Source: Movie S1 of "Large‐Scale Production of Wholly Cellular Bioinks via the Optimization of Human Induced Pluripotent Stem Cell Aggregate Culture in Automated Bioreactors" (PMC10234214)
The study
The authors grow aggregates of human induced pluripotent stem cells in stirred bioreactors, then test what the aggregates can become and whether they can be packed and 3D printed. Two cell lines are used, SCVI-15 and WTC-11.

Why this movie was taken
It belongs to the test of vascular differentiation. Aggregates were treated with CHIR and BMP-4, then VEGF and forskolin, embedded in collagen-Matrigel on day 5, and apparently fixed on day 10, stained whole, cleared and imaged by confocal microscopy. White signal is VE-cadherin, a marker of vascular endothelial cells. Two fields of view of one cell line are shown side by side. The later part is labelled WTC-11; the first frame shown has no label and is presumably SCVI-15. This is a focus series, not a time course: successive image planes are 5 µm apart in depth, played at 2 planes per second, each repeated over many video frames. Scale bar 20 µm.

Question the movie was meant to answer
Where is VE-cadherin found, and how are the stained cells arranged through the depth of the tissue in each line?

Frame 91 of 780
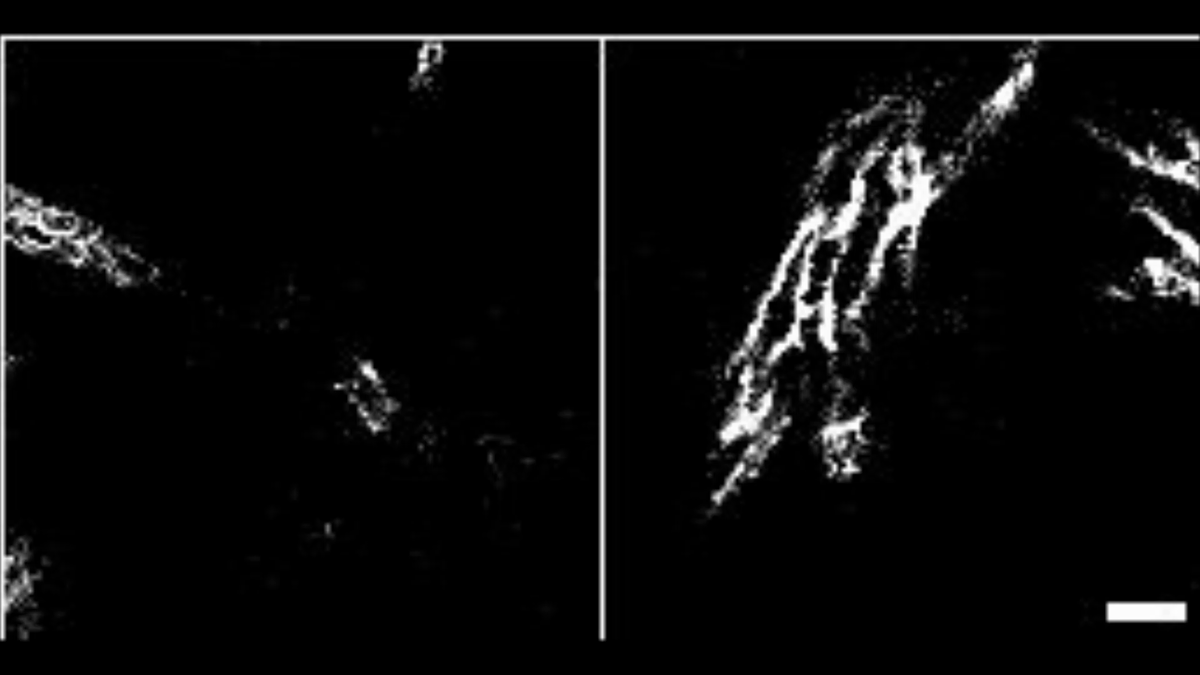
These human iPSC aggregates have been pushed toward blood vessel. CHIR activates Wnt signalling and, with BMP-4, directs pluripotent cells to mesoderm; VEGF and forskolin, which raises cAMP, then favour endothelial fate. In other hiPSC cultures, VEGF plus a cAMP analogue gave far more VE-cadherin-positive cells than VEGF alone (PMC5347991), and aggregates treated much like these sprouted within two days of embedding in collagen-Matrigel (PMC10492781). VE-cadherin marks endothelial identity and helps build the tissue: it binds its counterpart on the neighbouring cell and couples to actin through catenins, so it normally concentrates at endothelial borders. The tissue is apparently fixed, so the coming planes will test how these cells connect through depth, not how they grow.

At this first plane of SCVI-15, named on the opening title, endothelial cells have formed and are organised into elongated structures. In one field, VE-cadherin follows a bundle of roughly parallel strands, over 100 µm long, that fork and rejoin. Their spacing of about 10 µm could mean borders of long, aligned cells or separate thin cords. In the other field, a cord about 15 µm wide carries a mesh of VE-cadherin, probably the outlines of several joined cells, while short isolated pieces may be vessels crossing this plane. The dark regions may hold VE-cadherin-negative cells or only matrix, and no lumen can be established from one section.

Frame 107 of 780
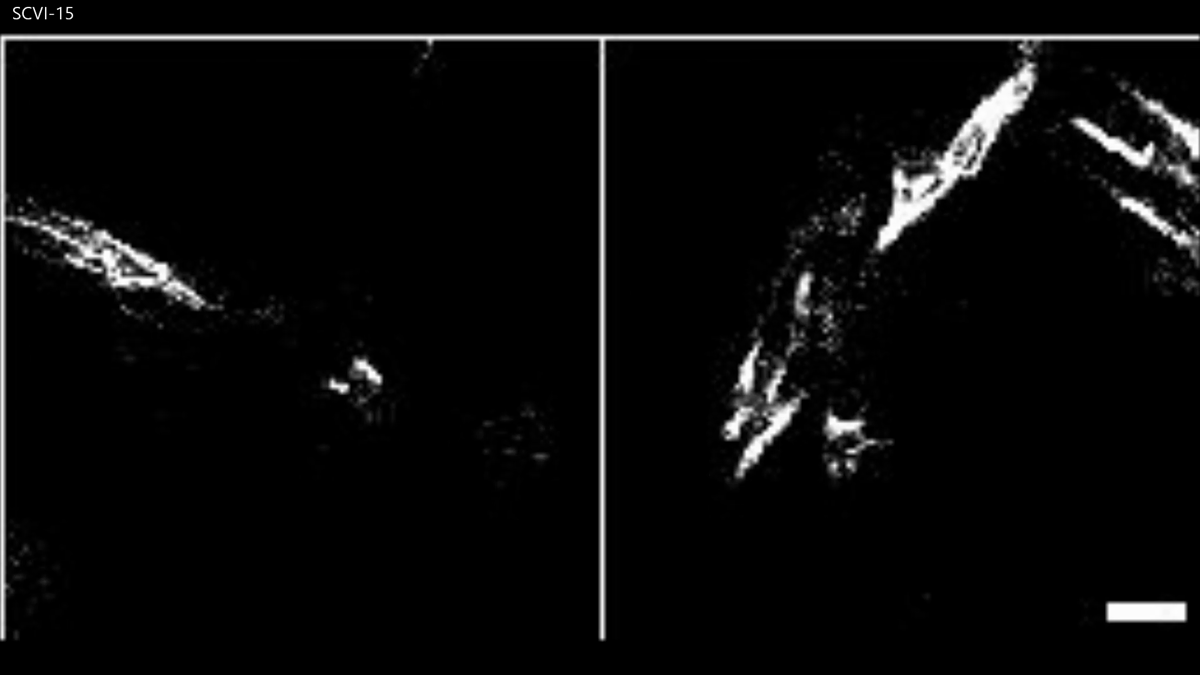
One optical step, about 5 µm, separates these views, so the fixed endothelial network is being sectioned, not remodelled. I will call later planes deeper, although the movie does not say from which side the series runs. The strand bundle is a thin layer: most of its middle is lost together at this depth, leaving VE-cadherin mainly at its far end. Strands that vanish together suit one flat layer of elongated, joined cells, though thin cords lying side by side would do the same.

Where the bundle's upper strands converged, a compact cord now comes into plane, about 60 µm long and 10 µm wide, so the layer probably continues into it. VE-cadherin encloses small dark spaces there, which could be cell outlines or a narrow lumen; a lumen would have to stay open through further planes. In the other field, the meshed cord reaches farther and tapers, so it runs obliquely through the gel. The isolated piece beyond its tip persists in altered form, supporting a structure crossing the plane.

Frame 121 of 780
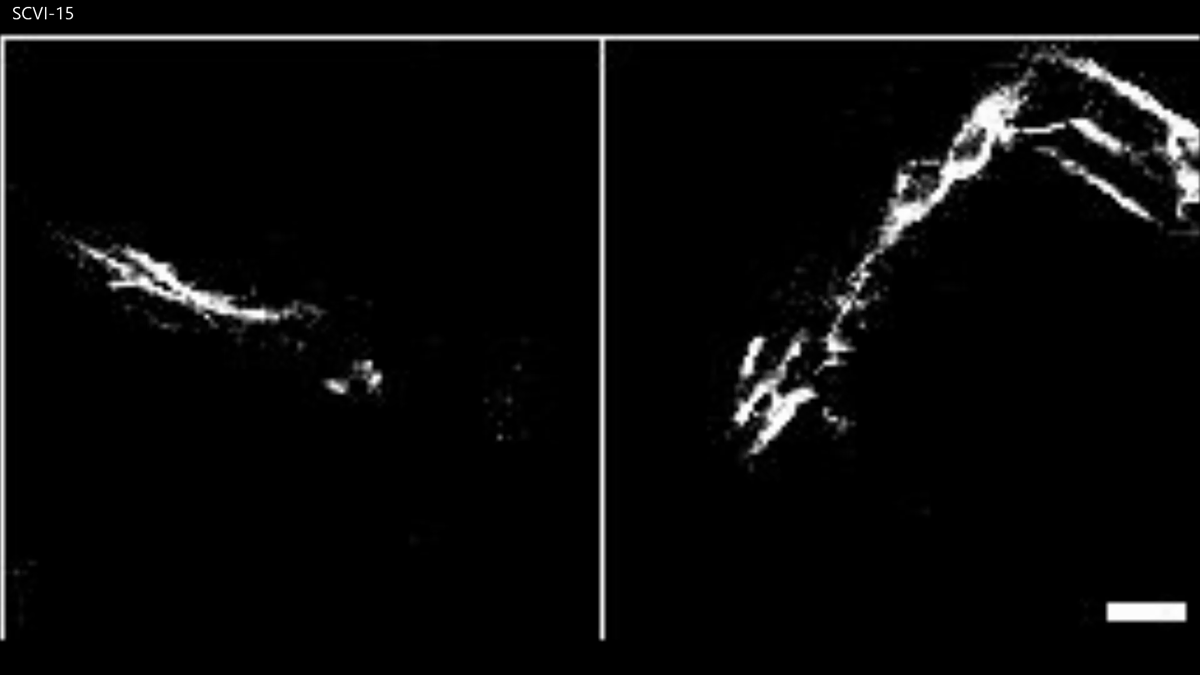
In SCVI-15, what looked like separate endothelial pieces now resolves into a connected, branching network. One step deeper in the stack, the compact cord thins into a tail about 30 µm long that reaches the remaining strands of the bundle, supporting the earlier guess that they are continuous. At its other end, a thin VE-cadherin-positive bridge, roughly 15 µm long, nearly or fully joins it to one of three oblique strands. Because VE-cadherin concentrates where endothelial cells meet, the bridge is probably a narrow contact between elongated cells, although a slender process could look similar.

The cord's two dark spaces persist and look clearer, each several micrometres across. They remain separated by VE-cadherin, so they could be adjoining cell outlines or unconnected lumen pockets; one 5 µm step cannot exclude a cell body.

In the other field, the tapered cord extends further toward the isolated piece, whose fragments surround a dark centre, as a small vessel in cross-section might. A gap still separates them.

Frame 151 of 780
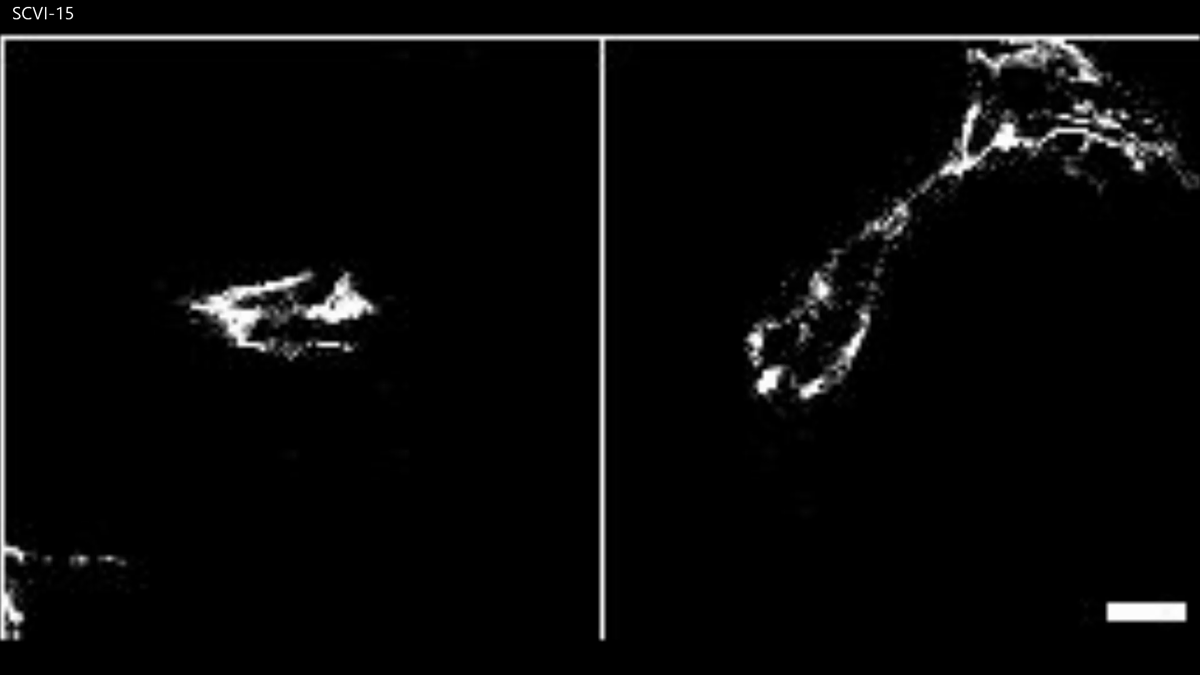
The SCVI-15 endothelial cells now look like the wall of a rounded, possibly hollow structure. Ten micrometres deeper in the fixed tissue, the parallel strands give way to a mesh and then to a nearly closed VE-cadherin outline, roughly 50 µm long and 25 µm wide, around a mostly dark centre. The flat layer proposed earlier is therefore better read as the curved roof of this structure. A tube or sac would give this sequence, but so would an endothelial sheath around VE-cadherin-negative cells, which this stain cannot show.

Between these planes the cord joins two of the oblique strands, which arch together over an elongated dark space about 50 µm long and 20 µm wide; one plane deeper finer VE-cadherin lines cross it. The oblique strands were therefore probably the sides of a second vessel-like segment, branching from the cord, and the finer lines the borders of cells in its wall. The cord's own two dark spaces do not persist as a matched pair, favouring cell outlines or short pockets over one continuous lumen.

In the other field, the cord shortens and opens into strands spanning about 18 µm, while the isolated piece fades without visibly joining it, so their connection remains unsupported. Another VE-cadherin-positive structure enters at the field edge.

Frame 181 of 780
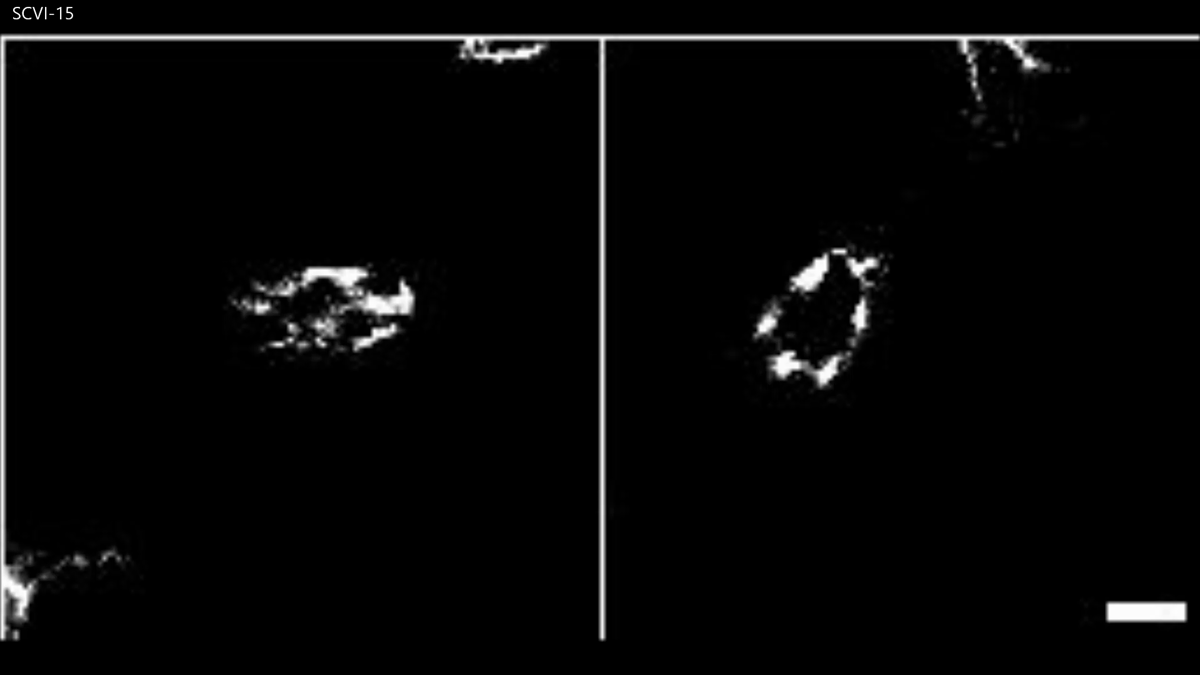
The endothelial cells line a rounded space more convincingly here. Two optical steps (about 10 µm) deeper in the fixed tissue, the large VE-cadherin outline still surrounds a dark centre, now cleared of most internal signal, and has shortened to a ring roughly 35 by 23 µm. A centre that stays open across this depth argues against one flat sheet of cells. VE-cadherin sits in about six dense patches joined by thinner stretches, probably junctions between several wall cells cut crosswise. Without a nuclear stain, VE-cadherin-negative cells could still fill the space.

The link from this structure to its neighbours lies only at shallower depth: the narrow cord disappears first, then the branches recede toward the field edge. This fits a sac or wide vessel segment joined to the network near its roof.

In the other field, the opened strands first form a nearly closed oval, then a broken outline, about 45 by 20 µm, with VE-cadherin inside. That could be a grazed wall or several packed cells, so a lumen is less certain there.

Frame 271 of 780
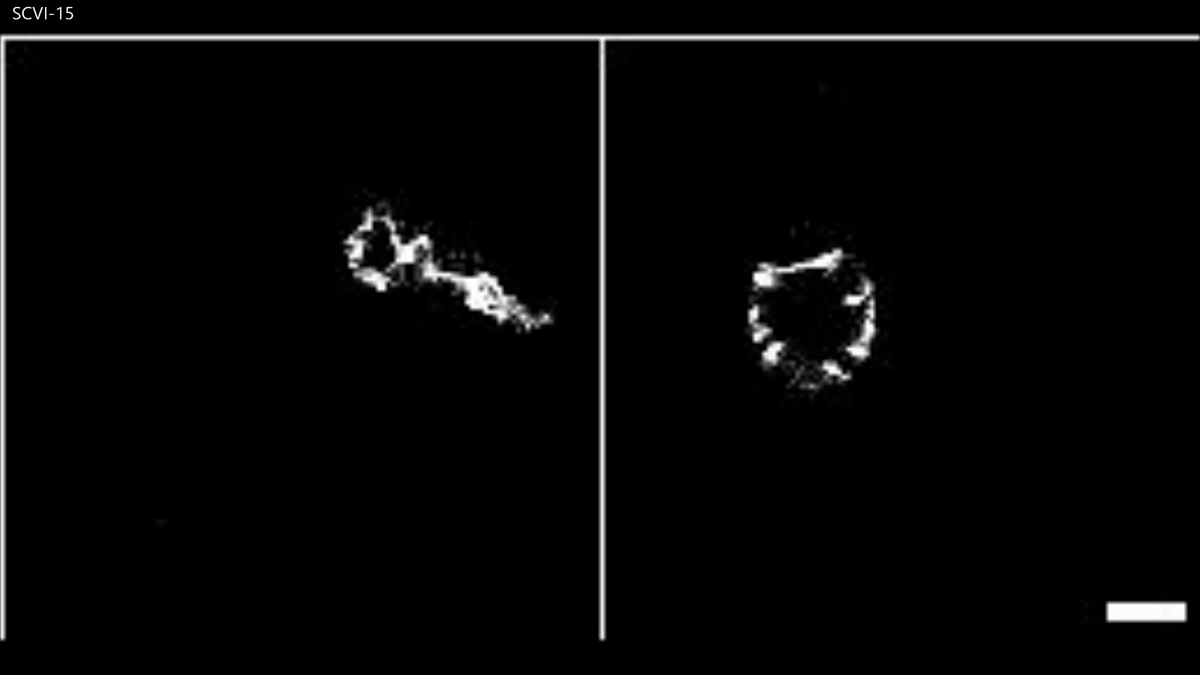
The endothelial cells form a wall that runs down through the fixed gel, which favours a vessel-like tube over the sac proposed earlier. Over another 30 µm of depth the VE-cadherin ring never closes off. It becomes smooth and compact, about 30 by 26 µm, then widens to roughly 35 by 32 µm around a dark centre. The wall also breaks into more, shorter patches, some angled inward, probably because more cell junctions, or overlapping cell edges, are cut crosswise. A deep sac or a sheath around unstained cells remains possible.

In the other field, the broken outline clears to an open oval, becomes a set of strands, and then resolves into a ring about 20 by 13 µm joined to a meshed cord about 40 µm long. This sequence suggests a branch point where an endothelial-walled channel, cut across, meets a cord lying nearly in the plane. The ring is open over only about two planes, so its lumen is less secure. The branches at the edges of both fields are lost early, so the network is sparser at this depth.

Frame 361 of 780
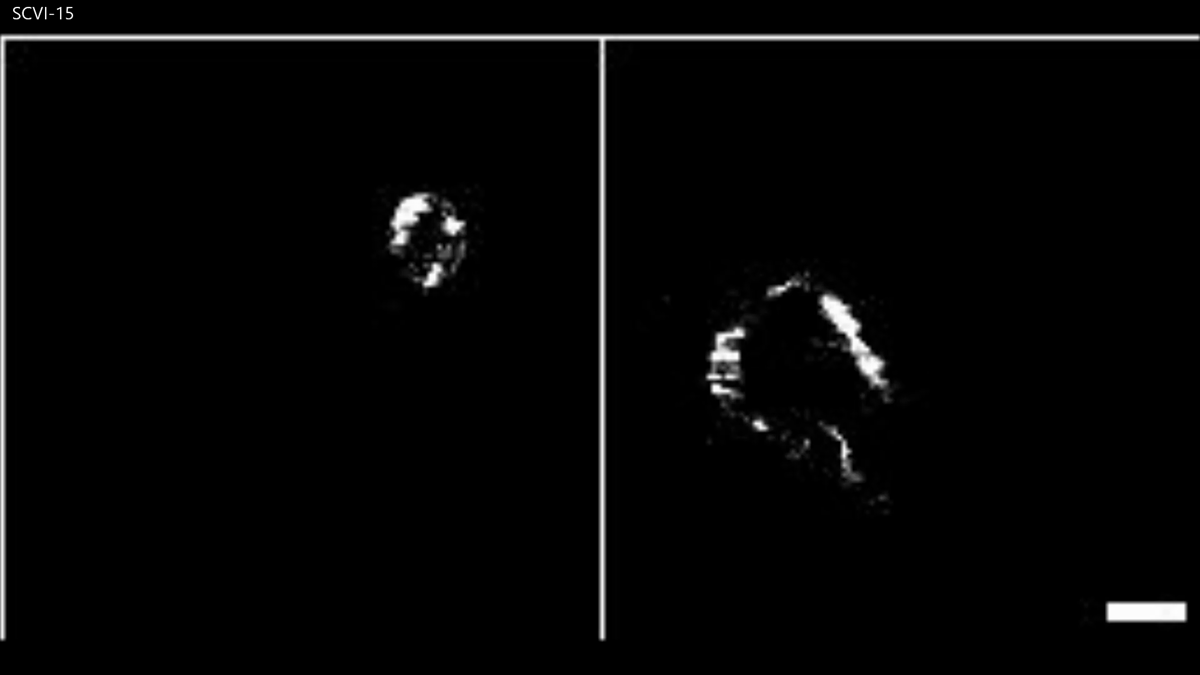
The endothelial tube gives off a tapering side branch, which supports a branched vessel over a simple sac. Over another 30 µm of depth in the fixed gel, the large ring first keeps a VE-cadherin-positive partition between its dark centre and a new pointed extension. One plane deeper that partition is gone, and both share one teardrop outline, roughly 90 by 40 µm. The partition was probably the branch's roof or a fold of wall at its mouth. A cross-strand near the tip suggests a few joined cells there, as a sprout might have. By the current plane most of the tip is lost and the wall has wide gaps, which may be the branch mouth or cell faces poor in VE-cadherin. The short parallel bars in the wall could be junctions, though scan jitter could exaggerate them.

In the other field, the cord disappears but its ring persists, about 19 by 24 µm, shifting sideways. I called that lumen insecure; its persistence now favours an oblique tube, though unstained cells could still fill it.

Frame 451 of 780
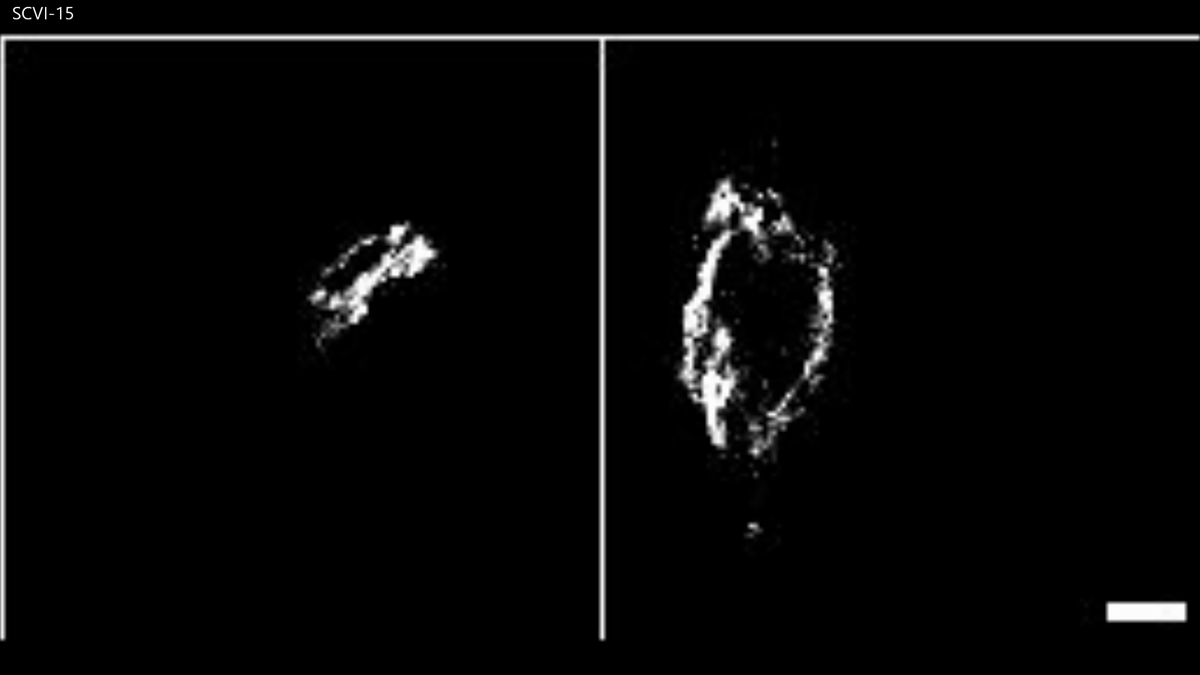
The endothelial wall keeps enclosing one dark space, now followed through about 100 µm of depth, which strengthens the case for a vessel-like channel. Within the next 10 µm the pointed branch is lost, and a thin VE-cadherin line briefly spans its former opening, as expected if the wall seals below the branch. The main outline shrinks, then lengthens to about 70 by 38 µm, so the channel probably widens or tilts into the plane. Along one side, VE-cadherin thickens and encloses a small dark pocket, about 8 µm across, which then flattens into a slit between two wall layers. This could be one cell's outline, a fold or a small branch alongside.

In the other field, the ring narrows until its centre closes, then gives way to two strands about 35 µm long with a slit between them. The tube probably pinches and bends into the plane, so I would no longer assume its lumen is continuous. Unstained cells could still fill either space.

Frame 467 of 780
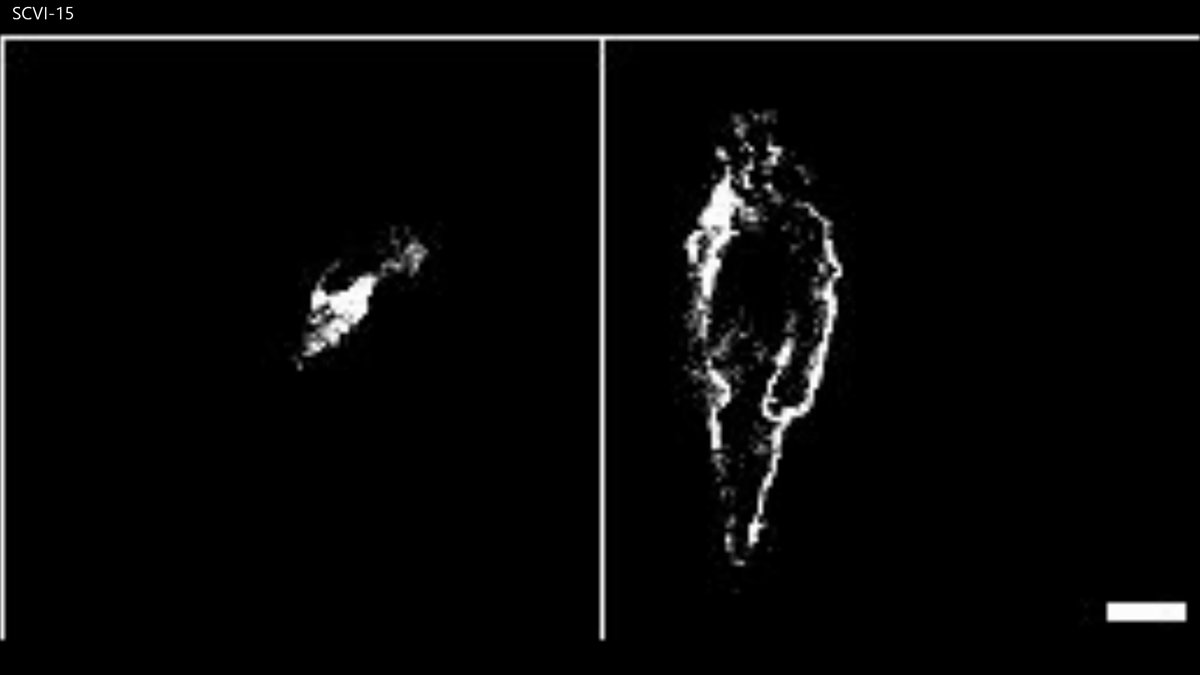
The SCVI-15 endothelial channel again opens into a tapering extension, strengthening the case for a branched vessel. One optical step deeper, about 5 µm, two VE-cadherin-lined walls run on from the main chamber for nearly 40 µm, converging from about 17 µm apart to a narrow tip where only a small spot was stained before. A second branch or a tilted end of the same tube would both fit.

At the mouth of this extension, a VE-cadherin line hooks back into the chamber for nearly 20 µm, leaving a narrow pocket against the wall. It resembles the partition at the earlier branch, and is probably a fold of the lining or the outline of one elongated cell. The double layer on the opposite wall has largely resolved, so that slit was local and shallow.

In the other field, the two strands give way to a dense patch with only a notch left, lying toward their far end; the centre of the stain has moved roughly 12 µm along the strands' line, while their starting end is nearly lost. The endothelial structure therefore probably runs on obliquely past its narrow point instead of ending there. The dense patch may be overlapping, junction-rich cells in its grazed wall, so a continuous lumen remains unproven.

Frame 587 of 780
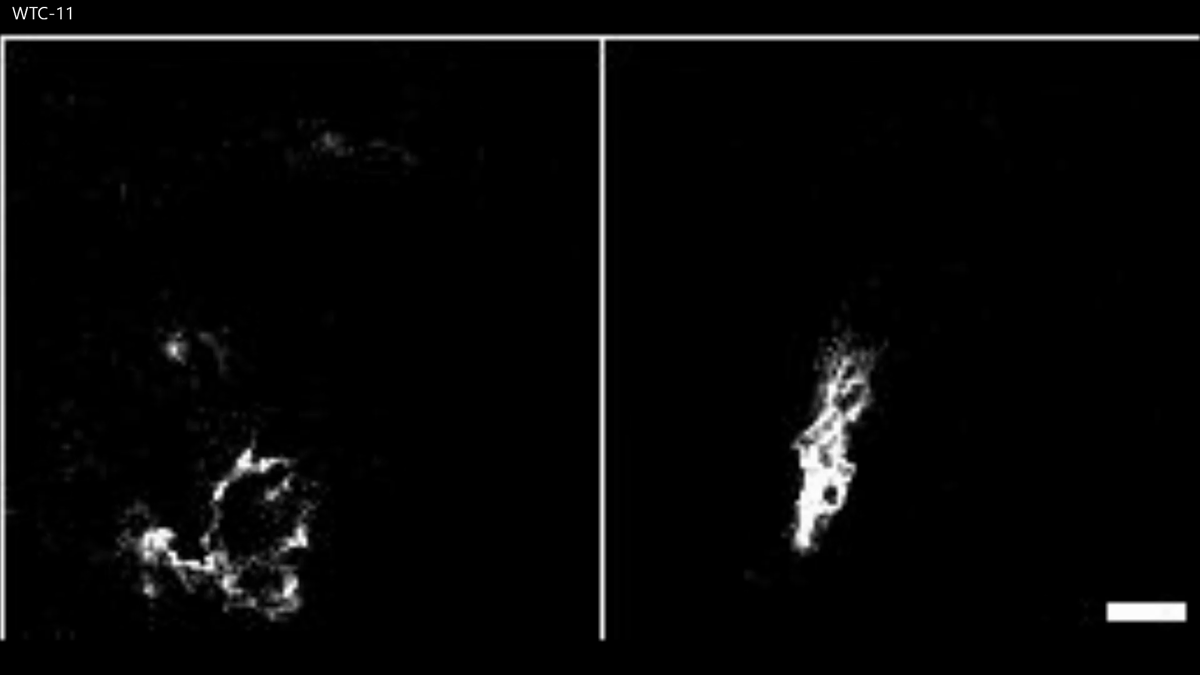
Endothelial cells also form and assemble in the second line, WTC-11, so the vascular programme is not peculiar to SCVI-15. This is a separate fixed sample, so its differences from the last view are not changes with depth. The SCVI-15 channel was still open in the last plane shown, leaving its lower end unresolved.

At the first WTC-11 plane, one field holds a wide branching mesh of VE-cadherin, about 75 µm across and reaching the field edges, with irregular dark spaces and several parallel strands, plus a separate patch near another edge. These probably trace the borders of many joined endothelial cells seen nearly face-on. One step, about 5 µm, later most of this layer is lost. What remains is a broken ring about 25 by 29 µm around a dark centre, already outlined within the mesh, with a smaller compartment beside it and a strand about 15 µm long leading to a dense remnant. The ring could be a vessel joining the mesh, or endothelial cells wrapped around unstained ones. The faint spots elsewhere are what is left of mesh and patch as they leave the plane.

In the other field, a VE-cadherin-positive cord lengthens from about 42 to 55 µm over the same step and carries a mesh, probably the borders of several packed, elongated cells. Its clearest dark space, about 5 µm across, could be a cell outline or a small lumen.

